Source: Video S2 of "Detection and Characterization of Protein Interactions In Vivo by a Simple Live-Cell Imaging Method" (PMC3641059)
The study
The authors develop PICT, an assay in living budding yeast (Saccharomyces cerevisiae). Rapamycin makes the FRB and FKBP domains pair, so an FRB-tagged bait is brought to an FKBP-tagged anchor, Pil1-RFP-FKBP, which sits at distinct sites on the plasma membrane. They combine it with photobleaching (FRAP) to study exchange of proteins at these sites. The cells are rapamycin-resistant (tor1-1, FPR1 deleted).

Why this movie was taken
It examines the anchor-bait pairing itself. The bait, the exocyst subunit Exo70, carries both FRB and GFP, and rapamycin is used to induce pairing. Exocyst proteins normally also lie in the cytosol and in cell-surface patches. A 488 nm laser was used for bleaching; the arrow points to the bleached anchor site. One greyscale panel, presumably the GFP channel (not stated). A clock in seconds starts at 0.00 but is not visible in the last frame; frame interval and scale are not given.

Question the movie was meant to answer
Does the GFP-tagged bait exchange at the bleached anchor site during filming, and if so how fast?

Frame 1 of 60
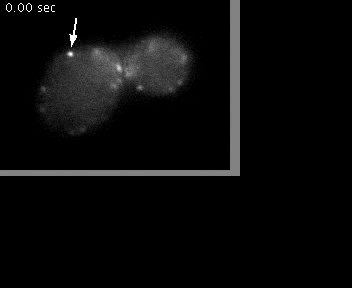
Exo70-FRB-GFP is split between a cytosolic pool and the cell surface in a large-budded yeast, which shows dim signal through both cell bodies and brighter spots at their edges. Exo70 is an exocyst subunit, and the complex normally tethers secretory vesicles to the plasma membrane where the cell is growing or dividing. The patches on both sides of the narrow neck probably mark this native pool, since in other work exocyst gathers at the neck late in the cycle to supply membrane for cytokinesis and septum building.

The discrete cortical spots away from the neck fit bait captured at Pil1-RFP-FKBP anchors, with rapamycin bridging FRB and FKBP. Pil1 builds eisosomes, which are known to be largely immobile. The anchor's RFP is not shown, so which spots are anchors is inferred; the arrowed one is identified by the authors.

That arrowed site, on the larger cell's cortex, is still intensely fluorescent, so it has apparently not yet been bleached. Bleaching will destroy its GFP without removing the protein. Signal would return if bleached bait leaves and fluorescent Exo70 from the cytosol replaces it, or if free FKBP sites fill; a lasting dark site would mean stable pairing.

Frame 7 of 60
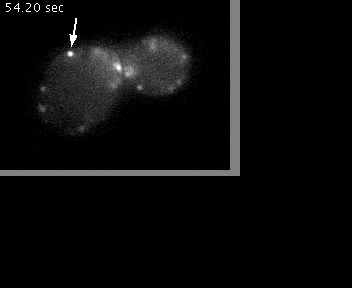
The Exo70-loaded anchor sites hold their positions for 54 seconds. The arrowed spot and the small spots along both cells' cortex stay put, as expected if the bait is tied to Pil1 in immobile eisosomes. The arrowed site has not been bleached, so this is still the baseline and says nothing yet about exchange.

The bait at the neck is less constant: the patches on both sides become brighter and more compact against the cell bodies, gradually, with some change in outline between time points. This is probably native exocyst, arriving with vesicles or gathering for cytokinesis.

The cortical sites also gain Exo70 relative to the cytosol. The arrowed spot's contrast over the cytosol rises about 1.3-fold, and several other spots gain by a similar or larger factor. That could mean rapamycin is still drawing free Exo70 onto anchors. Gradual bleaching and simple display rescaling, which probably explain the growing grain, would change spots and cytosol together and so do not explain the gain by themselves; a small focus shift that sharpened the spots could.

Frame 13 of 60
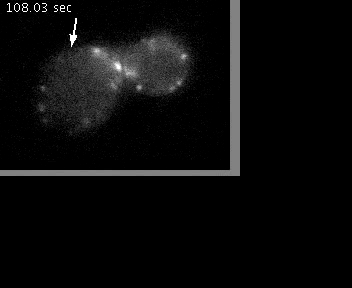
The laser destroys the GFP on Exo70 at the arrowed anchor between 81 and 90 seconds: the spot is bright at 81 s and gone by 90 s. Such an abrupt loss, with other cortical spots in both cells surviving, fits local photobleaching rather than bait release. The Pil1 anchor and the now-dark Exo70 are probably still there.

No discrete signal returns by 108 s, at least 18 seconds later, although the cytosol still holds fluorescent Exo70. Bound bait is therefore not exchanging quickly, as expected if rapamycin holds FRB and FKBP together stably; slower exchange remains possible.

Exo70 elsewhere is more changeable. The larger cell's cortical patch beside the neck condenses into a brighter spot, probably native exocyst gathering or more bait reaching anchors. A faint spot at that cell's far end fades by 72 s, before the bleach, perhaps a mobile native patch or one leaving focus.

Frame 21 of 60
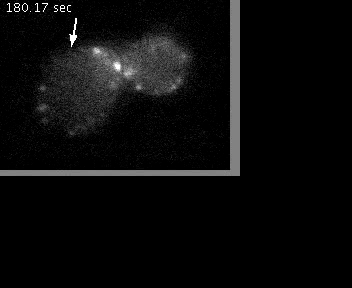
The bleached Pil1 anchor still regains no discrete Exo70 signal by 180 s, at least 90 seconds after the bleach. The cytosol remains fluorescent and a patch farther along the same cortex, toward the neck, stays bright, so neither lack of fluorescent bait nor local defocus easily explains the dark site. Bound Exo70 is probably staying on the anchor, held by the rapamycin-bridged FRB and FKBP. The missing refill also suggests few free FKBP sites there, or little bait able to reach them.

Unbleached sites behave unevenly. The larger cell's far-side spots hold their positions and stay visible, whereas the smaller cell's spots dim, first the one at its far edge and later the pair below it. Imaging bleach or a focus shift could explain this, since that cell's rim also blurs, but loss of native exocyst is possible.

Exo70 persists on both sides of the neck, with no visible septum or separation.

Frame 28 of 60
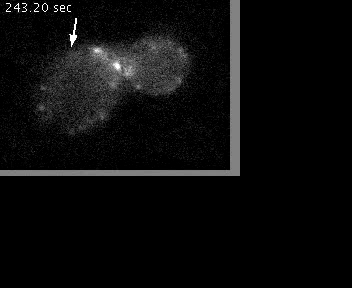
Exo70 still does not lastingly refill the bleached Pil1 anchor. A faint dot lies at the arrowed cortex at 225 s, roughly a quarter of the pre-bleach signal relative to the cytosol, but it is gone by 243 s, at least 150 seconds after the bleach. The cytosol remains fluorescent, so the result still favours bait held stably by the rapamycin bridge, with any exchange slow or small on this timescale.

Elsewhere, Exo70 signal at the cortex changes. A spot on the larger cell's side below the neck, barely above background before, becomes distinct by 225 s and is still present at 243 s. This could be bait reaching an anchor, a native exocyst patch, or a site coming into focus. The smaller cell's far-edge spot is clearer again at 225–234 s, so its earlier dimming was probably partly focus rather than lasting loss. Of the larger cell's far-side spots, the upper holds its contrast over the cytosol, while the lower dips at 225 s and is back by 243 s, again probably focus or noise. The smaller cell's spot beside the neck starts to dim.

The neck patches persist on both sides, still without visible separation.

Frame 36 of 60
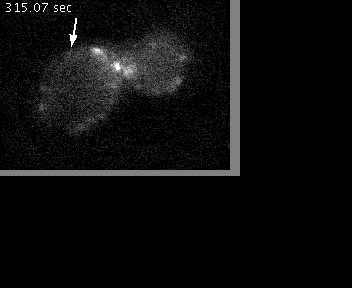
Exo70 at the arrowed Pil1 anchor is still not clearly replaced: only faint flickers, and no lasting spot, appear through 315 s, at least 225 seconds after the bleach. The patch farther along the same cortex flickers but remains bright, so this side of the cell is still reasonably in focus. Bait release is therefore probably slow on a scale of minutes. The test is getting weaker, though, because imaging bleach is probably lowering the supply of fluorescent Exo70, so slight exchange could be missed.

The smaller cell's spot beside the neck loses most of its Exo70 signal over this interval, falling to roughly a third of its earlier contrast over the cytosol while the far-edge spot and the lower far-side spot persist. Shared imaging bleach would not single it out, so native exocyst may be dispersing there, or the site may be leaving focus.

The spot that became distinct on the larger cell's side below the neck does not last. It is clear at 252 s, weak by 270 s and merged into a diffuse cortical band by 279 s. That argues against stable new capture on an anchor and fits a transient native exocyst patch or a focus change.

Exo70 stays concentrated at the neck, compact on the larger cell's side and broader on the other, with no visible separation.

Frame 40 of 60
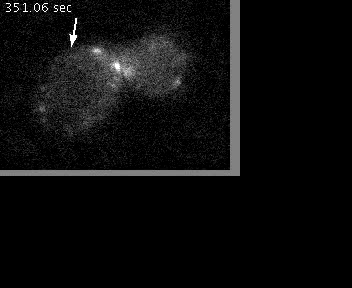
Exo70 at the arrowed Pil1 anchor still shows no lasting replacement through 351 s, at least 261 seconds after the bleach. The slight grain there at 333 s is no stronger than nearby noise and does not persist, so it is not recovery. The neighbouring patch toward the neck stays in place and visible. The result still fits bait retained for minutes by the rapamycin bridge, although slow exchange could hide beneath the weakening signal.

Weaker Exo70 sites separate a little by persistence. On the smaller cell's far side, the upper spot is lost into the diffuse rim after 315 s, while the lower one holds its position and is compact at 351 s, as an anchored site would. The larger cell's lower cortical band blurs and flickers, dipping around 333–342 s and about as bright again at 351 s, so it gives no evidence that native exocyst disperses there.

Exo70 remains concentrated on both sides of the neck, with no visible step toward separation.

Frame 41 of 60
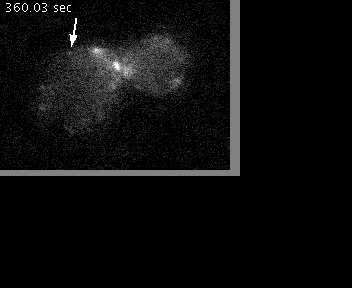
Exo70 at the bleached Pil1 anchor has not measurably exchanged by 360 s, at least 270 seconds after the bleach. A very faint smudge lies at the arrowed cortex, but it is far weaker than the neighbouring patch and close to the noise. It would need to persist and grow in place before it could count as fluorescent bait replacing bleached bait, so stable retention by the rapamycin bridge remains the better reading.

The other Exo70 sites show no clear change over these 9 seconds. The larger cell's weak far-side spots and the smaller cell's lower far-side spot keep their positions but look less compact. With so few photons left, noise or a slight focus shift could explain that without bait leaving. Exo70 also stays concentrated on both sides of the neck, so the native pool there shows no sign of dispersing.

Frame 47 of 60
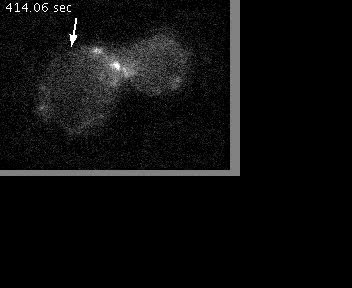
Exo70 at the bleached Pil1 anchor still shows no clear replacement through 414 s, at least 324 seconds after the bleach. The faint smudge seen there at 360 s is still present at 369 s, absent at 378 s, and comes and goes after that without growing. Averaged over this interval, a weak signal of roughly a tenth of the pre-bleach level does remain at the site, more than at neighbouring cortex. It could be GFP the laser missed or a little fluorescent bait that has entered. Most of the bait is therefore probably held by the rapamycin bridge for more than five minutes, with slow or partial turnover still open.

The unbleached sites hold their positions, as expected for bait on immobile eisosomes, but balanced exchange would look the same, so they do not test turnover. On the larger cell's far side, the lower Exo70 spot becomes compact again from 387 s at its old position, while its upper neighbour flickers in place, so their earlier blurring was probably focus or noise. By contrast, small spots at that cell's lower end are distinct at 378 s but merge into a diffuse band by 387 s, too brief to show stable capture.

Exo70 stays concentrated at the neck, with no visible separation.

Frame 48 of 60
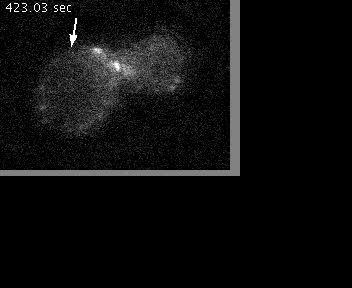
Exo70 at the bleached Pil1 anchor remains unreplaced at 423 s, at least 333 seconds after the bleach. The arrowed cortex has no discrete spot, while the neighbouring patch toward the neck stays bright. This adds nine seconds to the case for stable retention by the rapamycin bridge, but does not exclude slow turnover below the noise.

On the smaller cell's lower far side, Exo70 now resolves into two close spots where the previous time point showed one spot with a diffuse skirt. The total signal there is not clearly higher, so this is more likely focus or noise separating two existing sites than new bait arriving. It fits the pair seen there earlier, and would suggest that both sites have kept bait, though one time point cannot settle it.

The neck pool persists on both sides, with only small changes in outline and no visible separation.

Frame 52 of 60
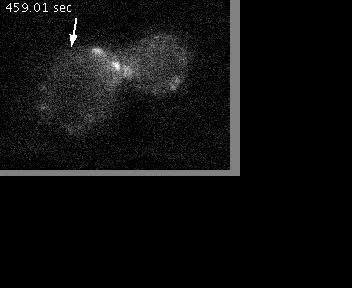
Exo70 at the bleached Pil1 anchor still shows no clear replacement through 459 s, at least 369 seconds after the bleach. The patch toward the neck stays bright. Any signal at the arrowed cortex is no more than about a fifth of the pre-bleach level relative to the cytosol and hard to separate from noise at single time points. Retention of most bait by the rapamycin bridge remains the best reading, with slow or partial turnover still possible.

The smaller cell's lower far side does seem to hold two Exo70 sites, as suspected at 423 s. The pair stays in the same place at every time point, with the lower spot stronger around 441 s and the two more nearly equal and partly merged by 459 s. That flicker is probably noise or focus, and the fixed positions fit bait on immobile eisosomes.

Exo70 remains on both sides of the neck, with no visible separation.

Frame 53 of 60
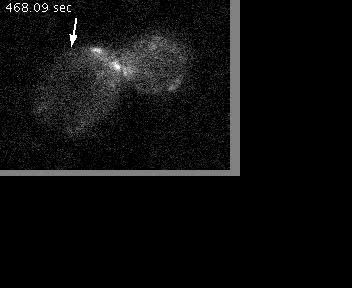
Exo70 at the bleached Pil1 anchor shows no measurable exchange by 468 s, at least 378 seconds after the bleach. The arrowed cortex has no discrete spot. The neighbouring patch toward the neck looks slightly drawn out along the membrane but does not extend to the bleached site, so fluorescent bait is not visibly spreading in from the side either. Retention by the rapamycin bridge for more than six minutes remains the best reading, with slow turnover still possible below the noise.

The other Exo70 sites change no more than their usual flicker. The smaller cell's lower far-side pair merges into one short streak along the same stretch of cortex, and the larger cell's far-side spots blur in place, as noise or slight defocus would produce without bait leaving. The neck pool stays bright on the larger cell's side and more diffuse on the other, with no visible separation.

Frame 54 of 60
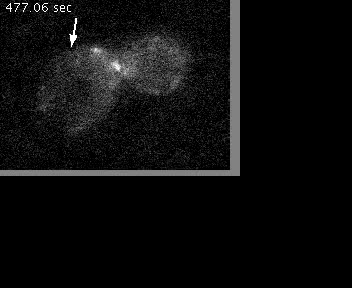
Exo70 at the bleached Pil1 anchor still shows no measurable exchange by 477 s, at least 387 seconds after the bleach: the arrowed cortex has only diffuse haze and no discrete spot. The neighbouring patch toward the neck is compact again and somewhat dimmer, so its stretched outline at 468 s was probably flicker rather than bait moving along the membrane. Retention by the rapamycin bridge remains the best reading, with slow turnover still possible below the noise.

On the smaller cell's lower far side, the Exo70 streak fades into a diffuse rim within these nine seconds. Much of that cell's edge is also diffuse, so a focus shift or noise is more likely than sudden release from both anchors; a return at the same place would support that.

Exo70 stays concentrated on the larger cell's side of the neck and weaker on the other, with no visible separation.

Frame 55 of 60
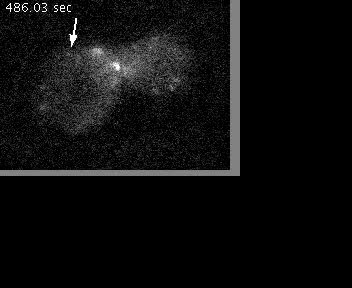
Exo70 on the smaller cell's lower far side reappears at 486 s as two close, weak spots on the same stretch of cortex where it had faded into the rim nine seconds earlier. The return to the old position is what a focus shift or noise predicts, and it makes sudden release from both anchors unlikely. Rapid rebinding at those same sites cannot be strictly excluded, but it would be hard to reconcile with the bleached anchor, which has not refilled in more than six minutes.

At that bleached Pil1 anchor, Exo70 still shows no measurable exchange, now at least 396 seconds after the bleach; the faint grain beneath the arrow is no stronger than the noise around it. The neighbouring patch toward the neck is broader and dimmer but in place, within its usual flicker.

Exo70 remains compact on the larger cell's side of the neck and diffuse on the other, with no visible separation.

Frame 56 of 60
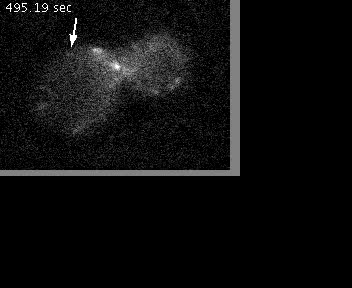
Exo70 at the bleached Pil1 anchor still shows no measurable exchange by 495 s, at least 405 seconds after the bleach: the arrowed cortex carries only haze, with even the faint grain of nine seconds ago gone. The neighbouring patch toward the neck is compact again at its old position, so this stretch of cortex is probably still in focus, and bait retention by the rapamycin bridge remains the best reading. Slow turnover below the noise is still possible.

On the smaller cell's lower far side, the Exo70 pair persists for a second time point after its reappearance, with the upper spot now the stronger. That supports a focus shift or noise, rather than bait release, as the cause of the fading at 477 s. Between this pair and the neck, a spot becomes distinct on the smaller cell's lower cortex where signal was mostly diffuse before. It could be native exocyst gathering, bait reaching an anchor, or a site coming into focus. The larger cell's far-side spots are blurred but in place.

Exo70 remains concentrated on the larger cell's side of the neck, with no visible separation.

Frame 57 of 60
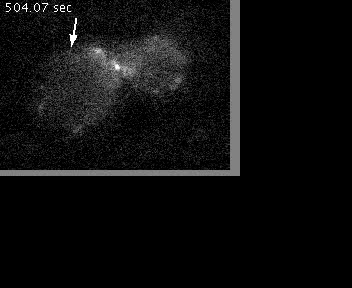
Exo70 at the bleached Pil1 anchor still shows no measurable exchange by 504 s, at least 414 seconds after the bleach, with only haze at the arrowed cortex. The neighbouring patch toward the neck is more diffuse and trails slightly along the membrane on both sides, but it stops short of the bleached site and is within its earlier flicker. Stable retention by the rapamycin bridge remains the best reading, with slow turnover still possible below the noise.

At the neck, Exo70 on the smaller cell's side stands out a little more as a broad patch facing the compact spot on the larger cell's side. Native exocyst could be gathering there, but the gain is no larger than earlier fluctuations and would need to last to count. No separation is visible.

The smaller cell's lower far-side pair partly merges again in place, adding nothing new about bait release.

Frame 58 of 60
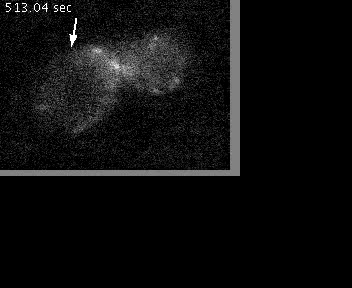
Exo70 at the bleached Pil1 anchor still shows no measurable exchange by 513 s, at least 423 seconds after the bleach. The haze along that cortex is slightly higher, but no discrete spot forms beneath the arrow, and the neighbouring patch toward the neck stays in place. Retention by the rapamycin bridge remains the best reading, with slow turnover still possible below the noise.

At the neck, Exo70 on the larger cell's side loses its compact peak and looks spread along the membrane within these nine seconds. Native exocyst could be dispersing there, but a slight focus shift is as likely, because other weak sites change at the same time: a small spot sharpens on the smaller cell's upper cortex, the recent spot on its lower cortex brightens, and the larger cell's lower band becomes more defined. The possible gain on the smaller cell's side of the neck does not grow, so it gives no support for exocyst gathering. No separation is visible.

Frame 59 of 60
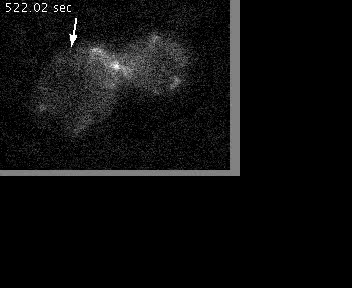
Exo70 on the larger cell's side of the neck is compact again at 522 s, in the same place where it looked spread along the membrane nine seconds earlier. Native exocyst is therefore unlikely to have dispersed at 513 s, and a focus shift or noise explains that change better. The smaller cell's side stays a diffuse streak, with no visible separation.

Exo70 at the bleached Pil1 anchor still shows no measurable exchange, now at least 432 seconds after the bleach. The neighbouring patch is broader and trails toward the neck, away from the bleached site, so it gives no sign of fluorescent bait moving in from the side. Retention by the rapamycin bridge remains the best reading, within the limits of this weak signal.

The smaller cell's far-side Exo70 signal holds its place, while the spot on its lower cortex nearer the neck and the larger cell's lower band both weaken. These sites have flickered before, so one time point does not show bait release.

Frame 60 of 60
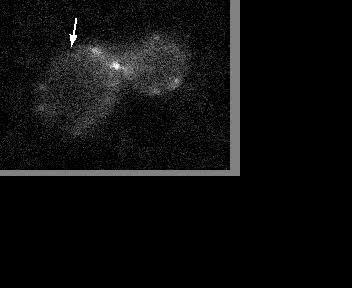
Exo70 at the bleached Pil1 anchor ends the movie without clear replacement. The arrowed cortex carries haze but no discrete spot, at roughly 440 seconds after the bleach if the nine-second spacing holds, as this frame has no clock. The site was among the brightest before bleaching, so substantial replacement should stand out as the weaker patch toward the neck still does. Averaged over the last ten time points, a faint local signal remains, about a seventh of the pre-bleach level relative to the cytosol, against about a sixteenth in the first ten after the bleach. That allows a small, slow return, but GFP the laser missed and noise could account for much of it. Most of the bait is therefore probably held for many minutes by the rapamycin bridge. The fluorescent pool has faded, and the anchor's RFP is not shown to confirm that it survived the bleach.

The Exo70 spot that emerged on the smaller cell's lower cortex around 495 s is clear again, as is the larger cell's upper far-side spot, so their weakening nine seconds earlier was probably focus or noise rather than release. The neck pool stays compact on the larger cell's side, and the two cells finish with no visible separation.

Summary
In this large-budded yeast, Exo70-FRB-GFP is shared between the cytosol, a neck pool that is probably native exocyst, and cortical spots. Some of these spots are probably bait held by rapamycin at Pil1-RFP-FKBP anchors, which sit on eisosomes, known to be stable and immobile (PMC3285718). Through 81 s the arrowed anchor stays fixed and its contrast over the cytosol rises by about a third, as do other spots, perhaps from continued capture. Between 81 and 90 s its signal vanishes while other spots survive, as expected for local bleaching that leaves dark Exo70 bound. No lasting discrete spot returns by the end, roughly 440 s later, although the cytosol keeps fluorescent Exo70. Faint dots come and go there, for example at 225 s and 360–369 s.

Several unbleached sites flicker but keep their positions, which shows persistence but does not test exchange. Exo70 stays at the neck throughout, compact on the larger cell's side and more diffuse on the other, without visible separation. The cytosol grows much noisier at nearly constant displayed brightness, as expected if the display is rescaled while imaging bleaches the pool, so late small changes carry little weight.

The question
The movie answers mostly. Exo70 at the bleached anchor shows no substantial exchange for roughly 440 s. Averaged over time points, the site holds about 6% of its pre-bleach signal relative to the cytosol in the first 90 s and about 10–15% later, against near zero at neighbouring cortex. The small rise is within reach of systematic error, so it may be slow partial exchange, unbleached residue or noise. Saturation of the spot before bleaching would make these fractions overestimates. The key frames are those between 81 and 90 s, when the spot disappears, and 108, 180, 315, 423, 495 s and the final frame, when no discrete spot is present. Cytosolic bait and the nearby bright patch argue against simple defocus or total lack of fluorescent Exo70. In the companion movie of the transient Ede1–Syp1 pair, a bleached site seems to refill within about 20 s, so fast exchange can be seen by this approach. No exchange rate can be given: there is one bleached site, a fading fluorescent pool and no RFP image to confirm that the anchor survived.

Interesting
Exo70 at the larger cell's neck and in the patch beside it gains relative to the cytosol: the patch beside the neck roughly doubles, most clearly from just before the bleach to about 200 s. Uniform bleaching and simple rescaling would not change that ratio, so native exocyst, or bait, may be accumulating there. Confidence is moderate, because focus may shift. Bleaching these patches, with and without rapamycin, would test it.

Exo70 sites on the smaller cell differ in persistence. The bright spot beside the neck fades mostly between about 230 and 300 s, and the far-edge spot is lost after 315 s. The upper spot of the lower far-side pair persists, while its partner fades after 180 s and is distinct again from 423 s. A new spot appears on the lower cortex near 495 s. The lost or new sites may be mobile exocyst patches rather than anchors. Confidence is low to moderate, because focus also varies. Two-colour z-stacks with Pil1-RFP would separate these.

The arrowed anchor starts much brighter than most cortical spots. It may contain more Pil1, or several unresolved eisosomes, and so capture more bait. The brightness difference is clear but the cause is a guess. Exo70-GFP to Pil1-RFP ratios, with super-resolution imaging, would test it.

